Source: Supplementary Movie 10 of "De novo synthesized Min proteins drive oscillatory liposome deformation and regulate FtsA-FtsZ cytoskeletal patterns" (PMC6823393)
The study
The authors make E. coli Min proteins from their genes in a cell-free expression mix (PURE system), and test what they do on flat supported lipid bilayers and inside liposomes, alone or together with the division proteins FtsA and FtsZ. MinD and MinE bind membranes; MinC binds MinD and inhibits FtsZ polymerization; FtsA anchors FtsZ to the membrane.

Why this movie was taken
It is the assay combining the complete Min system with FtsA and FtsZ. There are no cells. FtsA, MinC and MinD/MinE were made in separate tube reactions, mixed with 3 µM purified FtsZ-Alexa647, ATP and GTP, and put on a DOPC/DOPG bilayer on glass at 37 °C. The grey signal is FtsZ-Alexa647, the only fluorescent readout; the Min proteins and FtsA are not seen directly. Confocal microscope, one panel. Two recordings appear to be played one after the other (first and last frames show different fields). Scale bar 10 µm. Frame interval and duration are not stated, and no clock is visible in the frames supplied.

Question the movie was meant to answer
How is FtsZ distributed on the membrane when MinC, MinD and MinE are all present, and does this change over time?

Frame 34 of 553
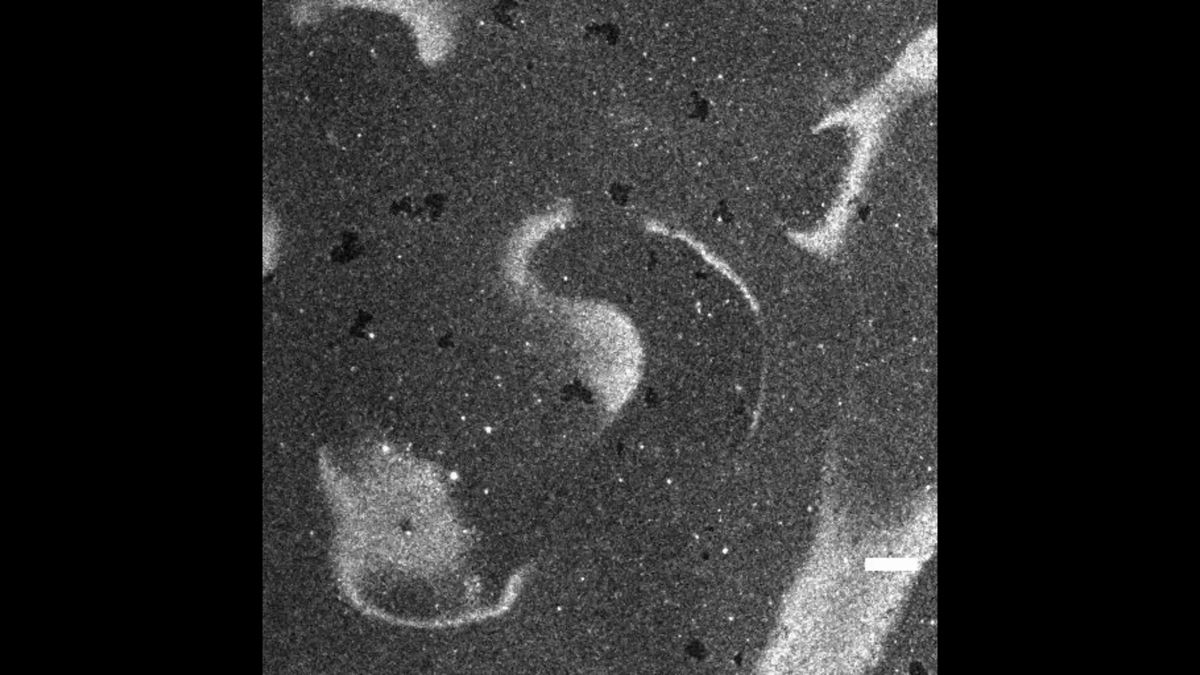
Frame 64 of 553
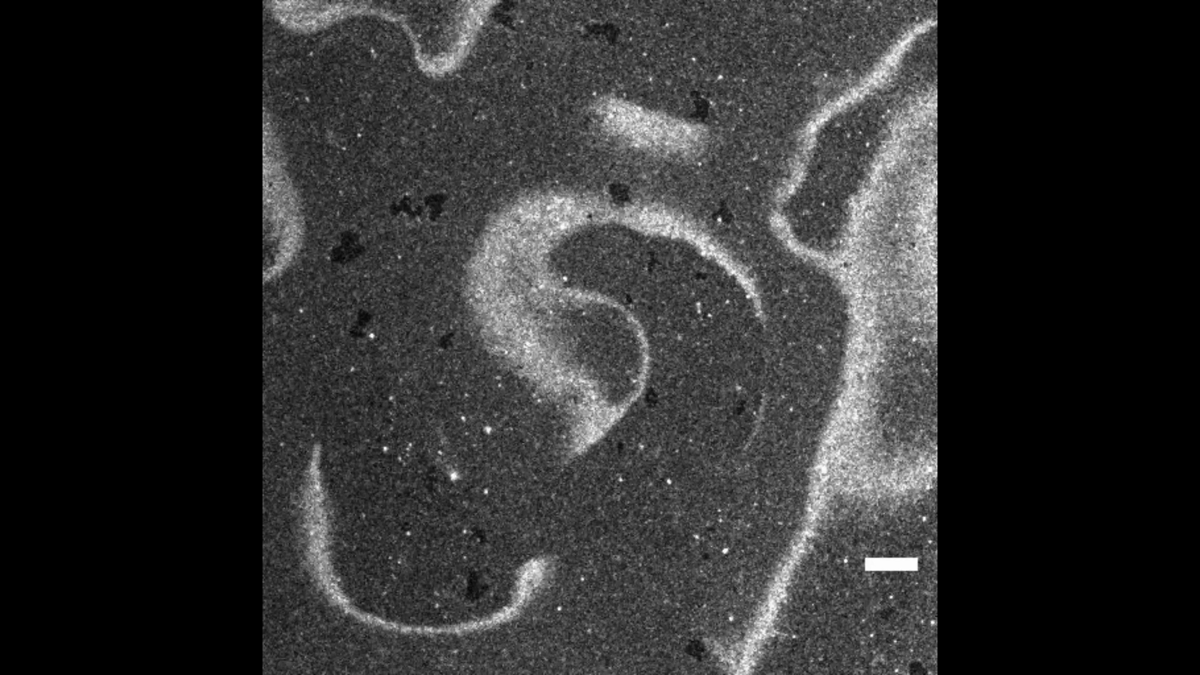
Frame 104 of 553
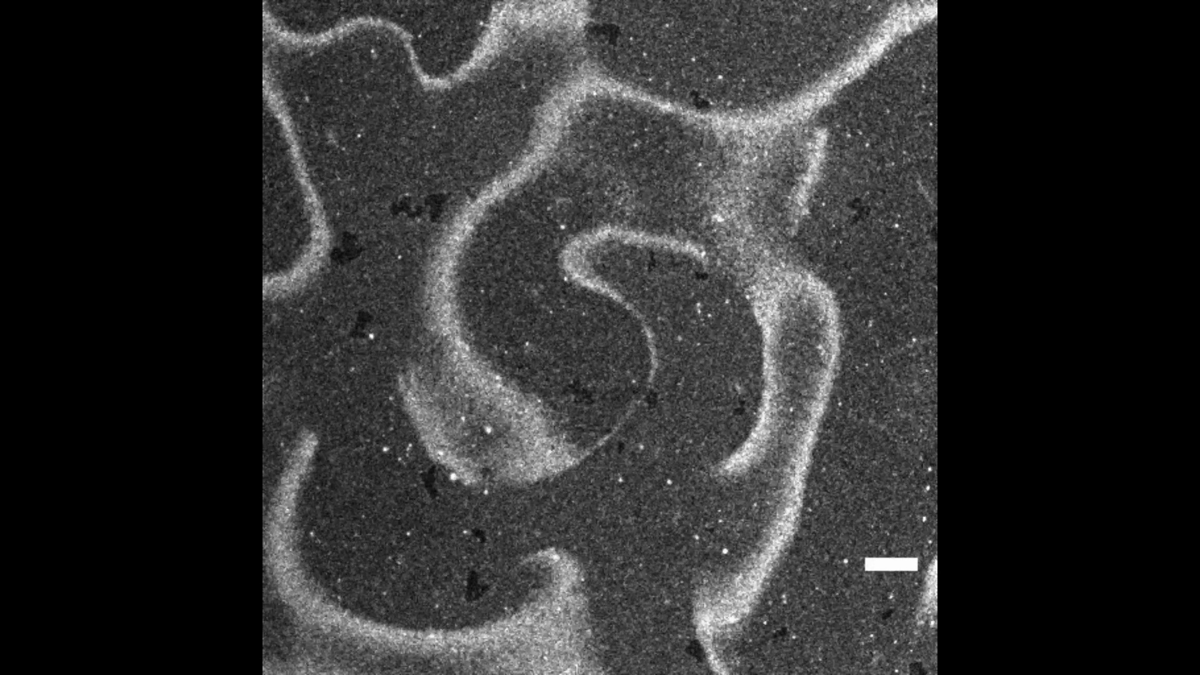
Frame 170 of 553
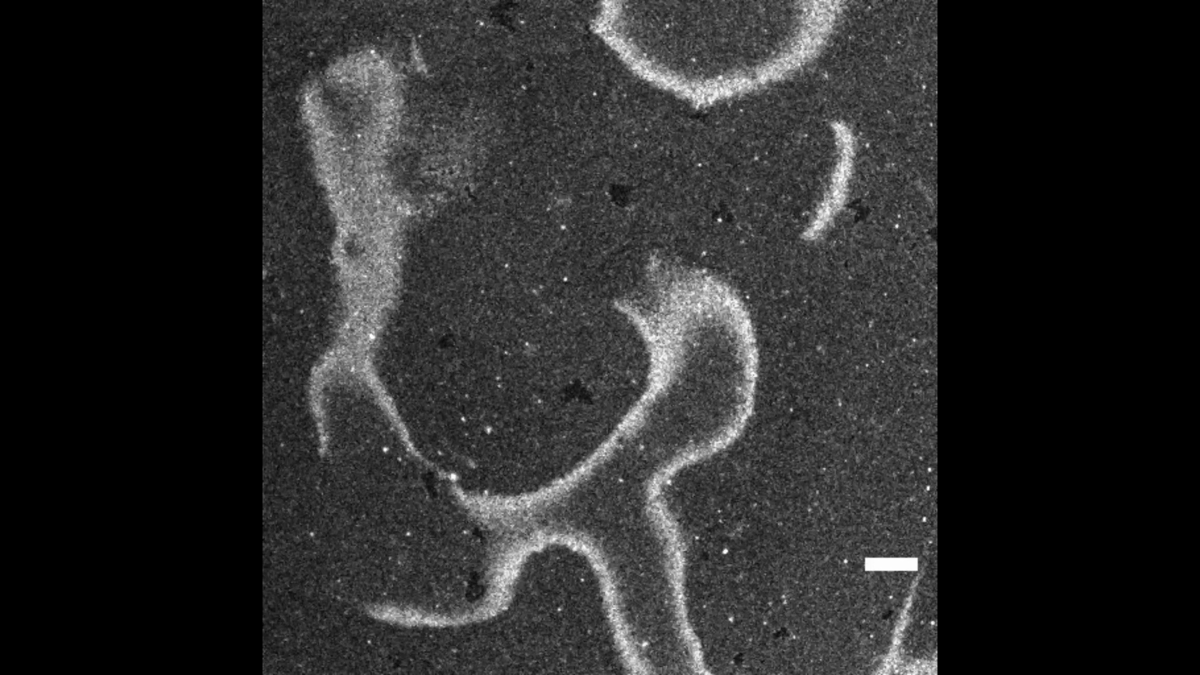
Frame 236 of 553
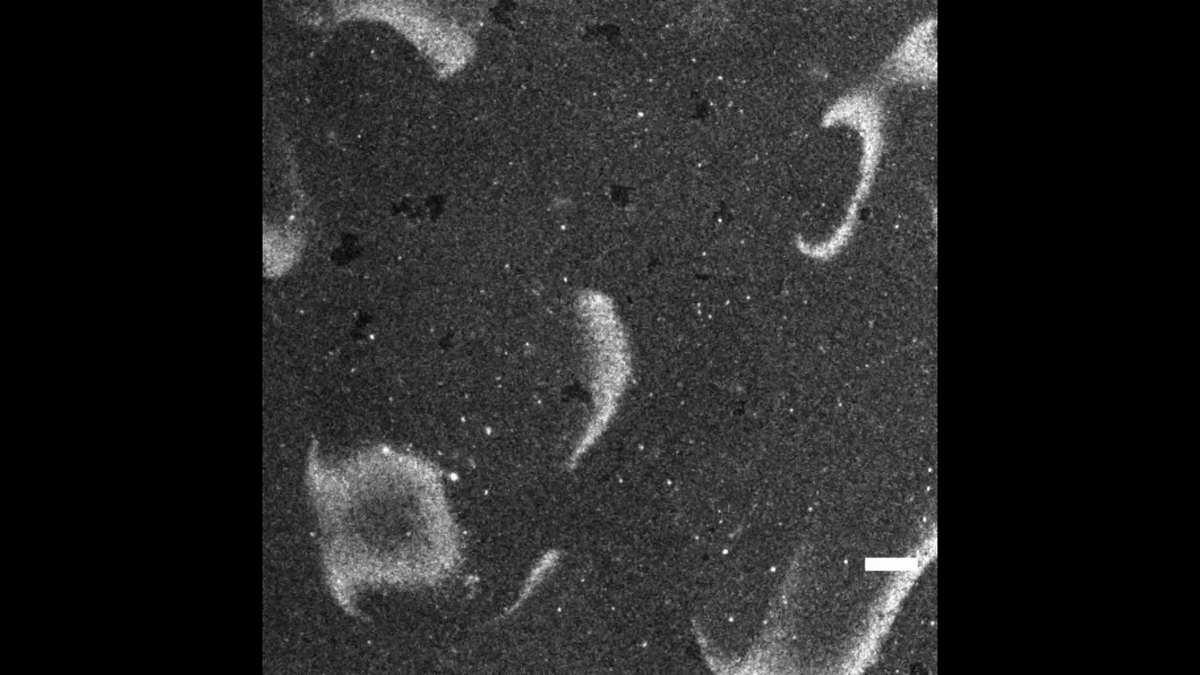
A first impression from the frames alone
Thin FtsZ seams outlast the patches they bordered and regrow toward membrane cleared earlier. Seen: when a patch empties, a narrow FtsZ line stays at its old sharp edge (central crescent from about frame 49, right band by 137-154, branched band by 214). The central line remains recognisable to about frame 151 and shifts only a few micrometres, while patch interiors fill and empty within a few tens of frames. The line then thickens mainly away from the freshly cleared side. A simple travelling Min wave would sweep the edge away. Inference: the seam marks a phase boundary where a new MinCD zone stops at the refractory, perhaps MinE-rich, rear of an older zone. FtsZ therefore persists where neither zone is strong, and the line records where an earlier wave stopped.

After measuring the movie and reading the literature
Thin FtsZ lines outlast the patches beside them
In one recording, when a patch of the division protein FtsZ empties, a line about 1.5-2 micrometres wide stays at its edge and later grows into the membrane that had emptied earlier, most likely because the line is the gap between two out-of-step zones of the unlabelled Min inhibitor.

The test that would settle the mechanism, MinD, MinE and FtsZ labelled together, cannot be run here: only FtsZ is seen, in one recording of one field.

The observation is real. Along the central crescent the patch clears at about frames 52-58 and leaves a line 1.4-2.2 µm wide. It dims, moves 2.7 µm by frame 142, then widens mainly to the right, 2.7 µm against 0.6 µm on the left. By eye, 6 of 9 kymograph lines at four sites show a Y-shaped or cusped trace; three do not. Across the field, the longest FtsZ-positive periods lie on curved lines; 8.9% of runs exceed 1.5 times the median and 1.1% exceed twice. Drift, saturation and repeated frames do not explain this.

The two sides of a line usually differ in history. Of 341 points with both sides dark, 64 cleared nearly together and 277 at different times. In all 277, from 13 of 13 pieces, the side cleared earlier refilled first; other settings gave up to 7 exceptions. That order is not special: random dark pairs follow it in 89-93% of cases. FtsZ-free time is roughly constant, so the zone that formed first ends first. The simplest reading is that the seam is a gap between Min zones out of step.

The Min channel supports this unevenly. In Movie 2 standing waves, new dim MinD zones stop short of old bright ones, leaving narrow dark gaps. Movie 3 shows the same by eye, but the measurement is weak. Travelling recordings have few such runs (0.9-2.3%), yet Movie 2 travelling waves still contain some lines, so the contrast is not absolute. Movie 11, without MinC, was only viewed.

A membrane flaw or permanent bundle is unlikely for the central seam, which moves and disappears. The synchronous minority may be wave collisions. The central seam regrows brighter than the original patch edge, which a passive gap does not by itself predict; FtsZ may add something.

The reader's core idea, FtsZ persisting between an older and a newer zone, is therefore likely but inferred. The line shifts, so it is not a fixed record of where a wave stopped. The MinE-rich rim is untested; local MinD depletion would look the same.

Fig. 6c and Supplementary Fig. 15 show thin lines without analysing them. The group's later paper reports FtsZ standing waves anticorrelated with MinC, and the seams follow from that. What is left is a description of the seams: a modest detail.

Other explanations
1. Stable FtsA-FtsZ bundle, or FtsZ holding Min off. For: bundles resist MinDE without MinC; the central seam regrows brighter (152 against 108). Against: the seam thins, dims, moves and vanishes; similar gaps form in Min movies not made with FtsZ. Residue was checked only at the central seam. About 0.07 as main cause.
2. Head-on collision of two waves. For: 64 of 341 flank points (45-120 of 327-428 across thresholds) cleared nearly together. Against: most cleared far apart in time. About 0.05 as general cause; plausible for the synchronous minority.
3. Membrane defect or debris. Against: specks and spots stay fixed, the central seam moves and disappears. About 0.01.
4. One travelling wave sweeping past. Against: travelling recordings have 0.9-2.3% long runs against 8.9% here; though Movie 2 travelling still shows a few lines. About 0.01.
5. Encoding, drift or saturation. Against: checks. Under 0.01.

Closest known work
Nearest: PMC9262947 (opened, passages), same group's follow-up. Same: MinDEC, FtsA and FtsZ on bilayers show planar, spiral and standing waves with MinC and FtsZ anticorrelated; standing period 105 ± 24 s. Left as new: only the described lingering line, its width, and the refill order; its Fig. S3 of standing waves was not seen and may show the lines.
PMC8155659 (opened, passages): standing waves of a MinD mutant enrich membrane proteins where MinD is depleted. No FtsZ seam in the passages read.
PMC8175580 (opened, passages): standing-wave chaos of Min proteins in vitro. Passages concern Min without FtsZ.
PMC4215534 (opened, passages): Min oscillation places FtsZ at the middle of compartments; MinE peaks at the trailing edge of a MinD zone. Different geometry.
PMC6158289 (not opened; abstract): MinDE patterns redistribute unrelated membrane proteins.

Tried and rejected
- First seam census crashed, rerun.
- Otsu threshold in Movies 2 and 3 counted dim new Min zones as Min-free; rerun at two lower thresholds. Both results are reported.
- Refill order as special to seams: rejected, random pairs give 89-93% here and 88-96% in Movies 2 and 3. In the second half of Movie 10 the same check gave 25 of 57, so it is uninformative there.
- Period from autocorrelation: 0.51 at 70 images with only 11 image pairs; not claimed.
- Time calibration from Fig. 6c: field not matched.
- Seam re-forming at the same place next cycle: recording too short.
- Not done: measurement of Movie 11, profiles of seams other than the central one. No tool calls remained for these or any further test.

